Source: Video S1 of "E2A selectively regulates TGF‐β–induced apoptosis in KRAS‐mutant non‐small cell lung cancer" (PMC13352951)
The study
The authors work with human non-small cell lung cancer cell lines, with mutant or wild-type KRAS. They use siRNA to lower the transcription factor E2A, add the cytokine TGF-β1, and measure cell death, cell shape and gene expression.

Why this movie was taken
It is one of four time-lapse films of A549 lung adenocarcinoma cells (mutant KRAS) given control or E2A siRNA, with or without TGF-β1 (5 ng/mL). From the file order and the names of the other three, this is probably control siRNA without TGF-β1, but the caption does not say so and the frames carry no treatment label. Single panel: grey is the transmitted-light view of the cells; green is NucView 488, a substrate that becomes fluorescent when cut by active caspase-3. IncuCyte live imaging; the methods state one image every 2 h, but the frame count suggests wider spacing here. The printed clock runs from day 0, 0:00 to day 1, 8:00 (32 h). Printed scale bar 70 µm.

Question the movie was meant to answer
Does caspase-3 become active in cells under this condition, in how many cells, and when?

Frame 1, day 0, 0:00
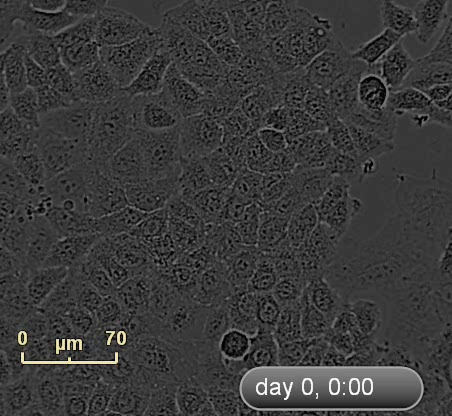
These A549 lung adenocarcinoma cells form a nearly continuous epithelial sheet, held together by cell-cell contacts and anchored to the dish, with mutant KRAS supplying growth and survival signals. Caspase-3 normally sits in such cells as an inactive precursor. If upstream caspases cleave it, it dismantles the cell, and it also cuts NucView 488, freeing a dye that binds DNA and lights the nucleus. The experiment asks whether E2A, a helix-loop-helix transcription factor, and TGF-β1, which in other epithelia can drive either a mesenchymal change or apoptosis, alter that decision. This film is probably the untreated control, so it should give the background rate of death.

At the start the population looks viable and epithelial: most cells are flat polygons with visible nuclei and tight borders, and no NucView signal is evident, so no caspase-3 activity is detected. Some cells are much larger and thinly spread, both within the sheet and in the gap beside it, showing the line's heterogeneity. Two cells have rounded up; without NucView signal they are more probably entering mitosis than undergoing late apoptosis, though early death or detachment remains possible. A cluster of small round bodies on the sheet may be remnants of an earlier death, but they are also unlabelled.

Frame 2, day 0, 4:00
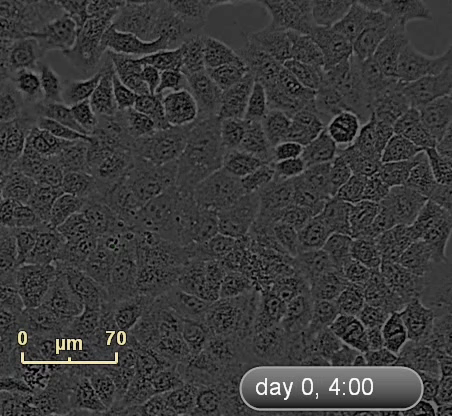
The sheet keeps cycling while caspase-3 activity stays almost absent. The field has shifted by about 65 µm between images, so I match cells by their neighbours. Some of the compact, angular cells at the upper left are new to the view, but those bordering the large flat cells were already present at 0 h as broader, flatter polygons. They have drawn in, with wider crevices between them, and one is rounding at about 25 µm across. This is probably crowding, local contraction or entry into mitosis; none carries label. A rounded cell elsewhere in the sheet carries a dark bar across its middle, most likely chromosomes aligned at metaphase. Nearby, two small dense cells lie side by side, probably daughters that have not yet respread. This supports the earlier mitotic reading of rounding, although the two original round cells cannot be followed with confidence.

The only NucView signal is a few faint specks in what is probably the same cluster of small bodies, now matched beside the large flat cells. That strengthens the idea that they are apoptotic remnants in which caspase-3 has cut the substrate. No intact cell nucleus is labelled, and death appears isolated.

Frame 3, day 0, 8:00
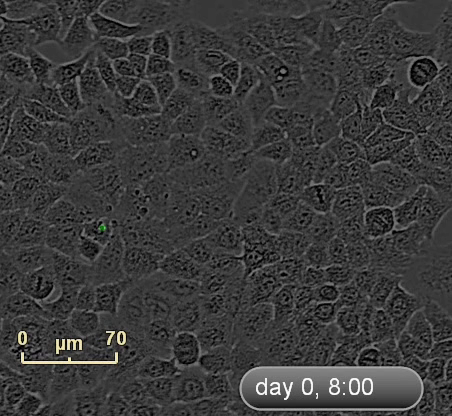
The sheet is still proliferating, and caspase-3 activity remains confined to one small site. The earlier metaphase cell and the paired dense cells are no longer rounded: matched by neighbours, their positions now hold flat, joined cells, as expected if division finished and the daughters respread, though that happened between frames. About half a dozen other cells have rounded up, and two carry a dark bar that is probably a metaphase plate. None has NucView signal, so rounding here still fits mitosis better than apoptosis.

The faint NucView specks seem to have become one brighter spot at the same cluster of bodies. It is only about 5 µm across, smaller than an intact nucleus, so it probably marks condensed DNA in an apoptotic fragment; more dye binding or better focus could explain the brightening. A small cell beside it has contracted edges but no label. The compact upper-left cells now fit together more tightly, so neighbouring contacts persist and death is not spreading.

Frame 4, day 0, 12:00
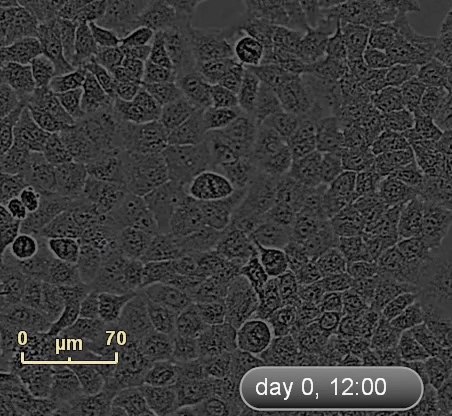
The sheet keeps dividing, and no caspase-3 activity is now detectable. The cells rounded at 8 h have flat, joined cells at their matched positions, with no label or obvious gaps, which fits completed mitosis and respreading rather than death. A new set has rounded, some with dense central material that is probably condensing chromosomes. At the left edge, two small, dark cells pressed together are probably fresh daughters; they are shrunken enough to resemble early apoptosis, but neither has NucView signal.

The one NucView-positive fragment has lost its signal, but a patch of dark granules about 15 to 20 µm wide remains at its matched site within the sheet. The remnant has therefore probably broken up there or been engulfed by a neighbour, with its dye lost, degraded or out of focus; epithelial cells can ingest apoptotic cells (PMC7448217). Some cells survive moderate caspase-3 activity (PMC9942801), but so small a fragment is unlikely to have been a living nucleus that recovered.

A spiky-edged cell near the centre has become narrower and darker beside a newly rounded neighbour. It may be losing adhesion or being reshaped by that neighbour, but without label it cannot be called apoptotic.

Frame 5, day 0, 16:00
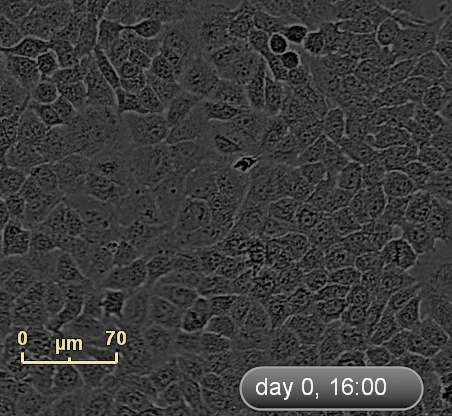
The sheet is still dividing without detectable caspase-3 activity, but one cell now looks unhealthy. At the sheet's right margin, beside a smooth bare or thinly covered gap, an enlarged cell carries a sharp dark bar, most likely a metaphase plate. The cells rounded at 12 h have been replaced by mostly flat, joined cells at their matched positions, including where the large oval mitotic cell sat, which again fits division and respreading. A new group of small, dense cells, at least three of them rounded, lies near the former metaphase cell. They are smaller than that cell and partly paired, so they are probably recent daughters, though their parents cannot be traced.

Among the large flat cells, a body about 15 µm long is now very dark, shrunken and jagged. It could be an early apoptotic cell, one dying without caspase-3, or a contracted daughter; lack of NucView signal leaves this open, since shrinkage alone does not show caspase activation.

The narrowed, spiky cell from 12 h appears to be back in the sheet, its granular body in contact with neighbours, so reversible reshaping now seems likelier than death.

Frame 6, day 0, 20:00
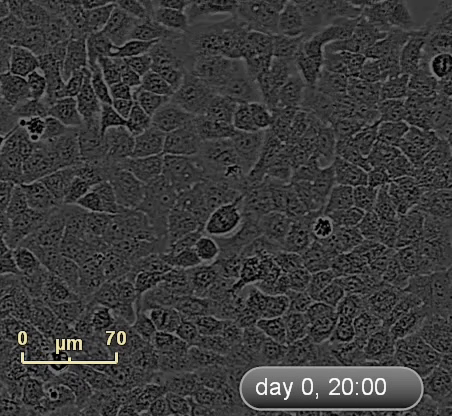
A few cells now look as if they are dying, yet none shows detectable caspase-3 activity. The jagged body among the large flat cells, matched by its neighbours, has shrunk from about 15 to 10 µm and lost much of its density without NucView signal. A contracted daughter is now less likely; it is probably a collapsing cell or a remnant being shed or cleared.

Below the compact upper-left cells, one cell has become a dark, lobed mass with round blebs and a thin tether to a neighbouring dark body. Blebbing means actomyosin squeezes cytoplasm through weakened cortex; caspase-3 can drive this by cleaving ROCK1 (PMC8087448), but mitotic or detaching cells also bleb. A second lobed body, about 14 µm across, sits alone in the right-hand sheet, smaller than the rounded mitotic cells of about 19 to 25 µm. A third dark, rounded body, about 15 µm across and partly hidden by the scale bar, has appeared in the lower-left sheet. All three could be apoptotic with label still to come.

Growth continues: the dense group seen at 16 h has been replaced by flat, joined cells, cells now cover most of the gap beside the former metaphase cell at the right margin, and a round cell at the right edge probably carries a metaphase plate. Two newly rounded, unlabelled cells near the centre may be entering or leaving mitosis.

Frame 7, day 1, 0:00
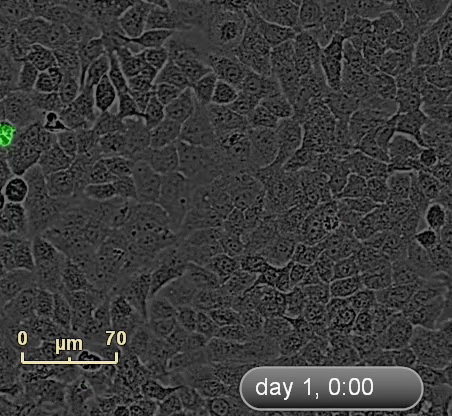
The sheet now shows its first strong caspase-3 signal: a rounded, blebbed cell about 17 µm tall, cut off by the left edge, is brightly NucView-positive. Matched by neighbours, it lies near the dark body at the far end of the 20 h tether, so that barely visible body is the likelier source. The blebbing mass itself could instead have detached and drifted there. The labelled cell's matched position was just outside the view at 20 h, so when its caspase-3 switched on, and how fast, cannot be told.

At the mass's own matched position sits a smaller, dense, angular body with a round lobe and no label, probably the collapsed cell or a fragment; caspase-3-independent death remains possible. The right-hand lobed body has become a paler, loose cluster of granules at its matched site. That fits a dead cell breaking up or being engulfed without detected caspase-3 activity, although respreading is not excluded. In the lower-left sheet, the dark body from 20 h probably persists, blebbed and still unlabelled.

The central rounded cells have given way to flat ones, while newly rounded cells beside the labelled one and at the right edge remain unlabelled, so cycling apparently continues around isolated death.

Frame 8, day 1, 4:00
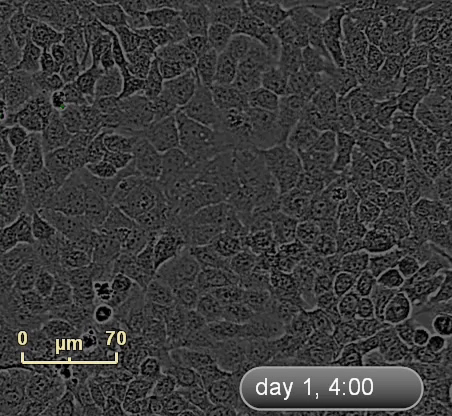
Caspase-3 activity remains confined to one part of the sheet. The blebbing mass first seen at 20 h has become a granular, clustered body about 15 µm long, now with a NucView-positive spot of about 4 µm at its edge. This favours caspase-3-dependent apoptosis, with the spot probably marking condensed DNA, although a stray fragment from the labelled neighbour cannot be excluded. Near that neighbour's matched position at the left edge, only a dark, barely labelled body remains in view. The bright cell probably detached, broke up or moved out of view; loss of signal is not recovery.

The unlabelled round cell below it has been replaced by flat, joined cells, consistent with completed division. In the lower-left sheet, death may be spreading among neighbours: a new lobed dark mass and a smooth, dense round cell lie above two dark, granular bodies, one of them probably the dark body present since 20 h. The smooth cell is only about 13 µm across, against roughly 19 to 25 µm for cells rounded in mitosis here, so a shrunken dying cell or a small daughter is likelier than a metaphase cell. None of the four is labelled. Other unlabelled cells have rounded at the lower right, some probably dividing, while the right-hand granular cluster persists, more compact but unlabelled, so how that cell died, if it did, stays open.

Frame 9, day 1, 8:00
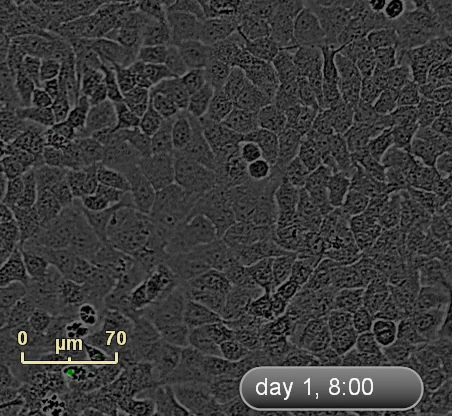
Caspase-3 becomes active at a new site as this film ends, while the rest of the sheet keeps cycling. About five dark, shrunken or granular bodies now cluster in the lower-left sheet, and two carry NucView. Matched by neighbours, the brighter spot, about 6 µm wide, lies at the edge of a granular body that was probably present, unlabelled, at 4 h and as a dark rounded body since 20 h on day 0. If the match holds, detectable label came up to 12 h after the cell had visibly condensed. A fainter signal marks an angular dark body close to the expected position of the small round cell, which supports the view that it was dying. The lobed mass is now a clump without clear label, beside a dense round body that is also unlabelled, so their death pathway stays open. The labelled body seen at 4 h is granular and keeps at most a trace of signal, probably because its marked fragment was lost.

Near the centre, two equal round cells sit together, probably fresh daughters; at the lower right, a rounded cell carries a likely metaphase plate. Both lack label. Over 32 h, detectable caspase-3 activity was sparse, mostly late and confined to a few bodies, consistent with low background death, though debris and lost cells prevent an exact count.

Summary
A549 cells live as a joined epithelial sheet in which division and rare death run side by side. Mutant KRAS is known to favour growth and survival; caspase-3 stays inactive until upstream caspases cleave it, after which it helps dismantle the cell and frees NucView's DNA-binding dye. Cells repeatedly rounded, some with probable metaphase plates, and flat, joined cells later occupied their places, as expected after division; by 20 h cells covered most of the gap at the sheet's right margin. NucView marked only small bodies at one site, at 4 and 8 h, probably remnants of an earlier death, and granules stayed there after the signal was lost. A jagged cell collapsed without label between 16 and 20 h, and by 20 h three other cells had become dark and rounded or blebbed. A strong caspase-3 signal appeared at 24 h in a rounded, blebbed cell. Smaller signals followed at 28 h, on a blebbing mass, and at 32 h, on two of about five dark bodies at a new site. Around them the sheet stayed continuous, with probable fresh daughters at 32 h.

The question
Caspase-3 does become active, but rarely and mostly late. NucView marks one probable remnant at 4 and 8 h, nothing at 12 to 20 h, one strongly positive cell at 24 h, one spot at 28 h (plus a trace at the edge) and two labelled bodies at 32 h. That suggests roughly three to five labelled dying cells in a field of well over a hundred, since fragments may share a source. The movie answers the question partly: it clearly shows sparse activation, but 4 h gaps, a shifting field and lost bodies prevent an exact count or onset times. Companion films of similar field size, identified only by file name, show at 32 h about 7 clearly labelled objects with control siRNA plus TGF-β1, 10 with E2A siRNA and 50 with both, against one bright and one faint here. This supports a low-death baseline, but each is a single field and touching bodies merge in such counts; this film's control identity is inferred.

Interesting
First, several cells looked dead without label. The jagged cell at 16 h shrank by 20 h, and a lobed body in the right-hand sheet at 20 h became a granular cluster that never showed NucView. They may have died without caspase-3, or activated it between images. Confidence is low; imaging every 10 to 15 min with a membrane-integrity dye, with and without a caspase inhibitor, would separate these.

Second, label may lag behind shrinkage. A dark rounded body at 20 h probably became the granular body that was labelled only at 32 h, and a small, dense round cell at 28 h lay where a faintly labelled angular body sat at 32 h. Late caspase-3 activation, slow dye build-up or mistaken matching could explain this. Confidence is low because bodies drift and the scale bar partly hides them; a fluorescent histone plus NucView in tracked cells would test it.

Third, very large, flat cells sit among compact ones in many frames. Their presence is clear, their cause is not: they may be polyploid, senescent or merely well spread. DNA content, EdU incorporation and senescence-associated β-galactosidase would distinguish these, and tracking would show whether they divide or die less often.

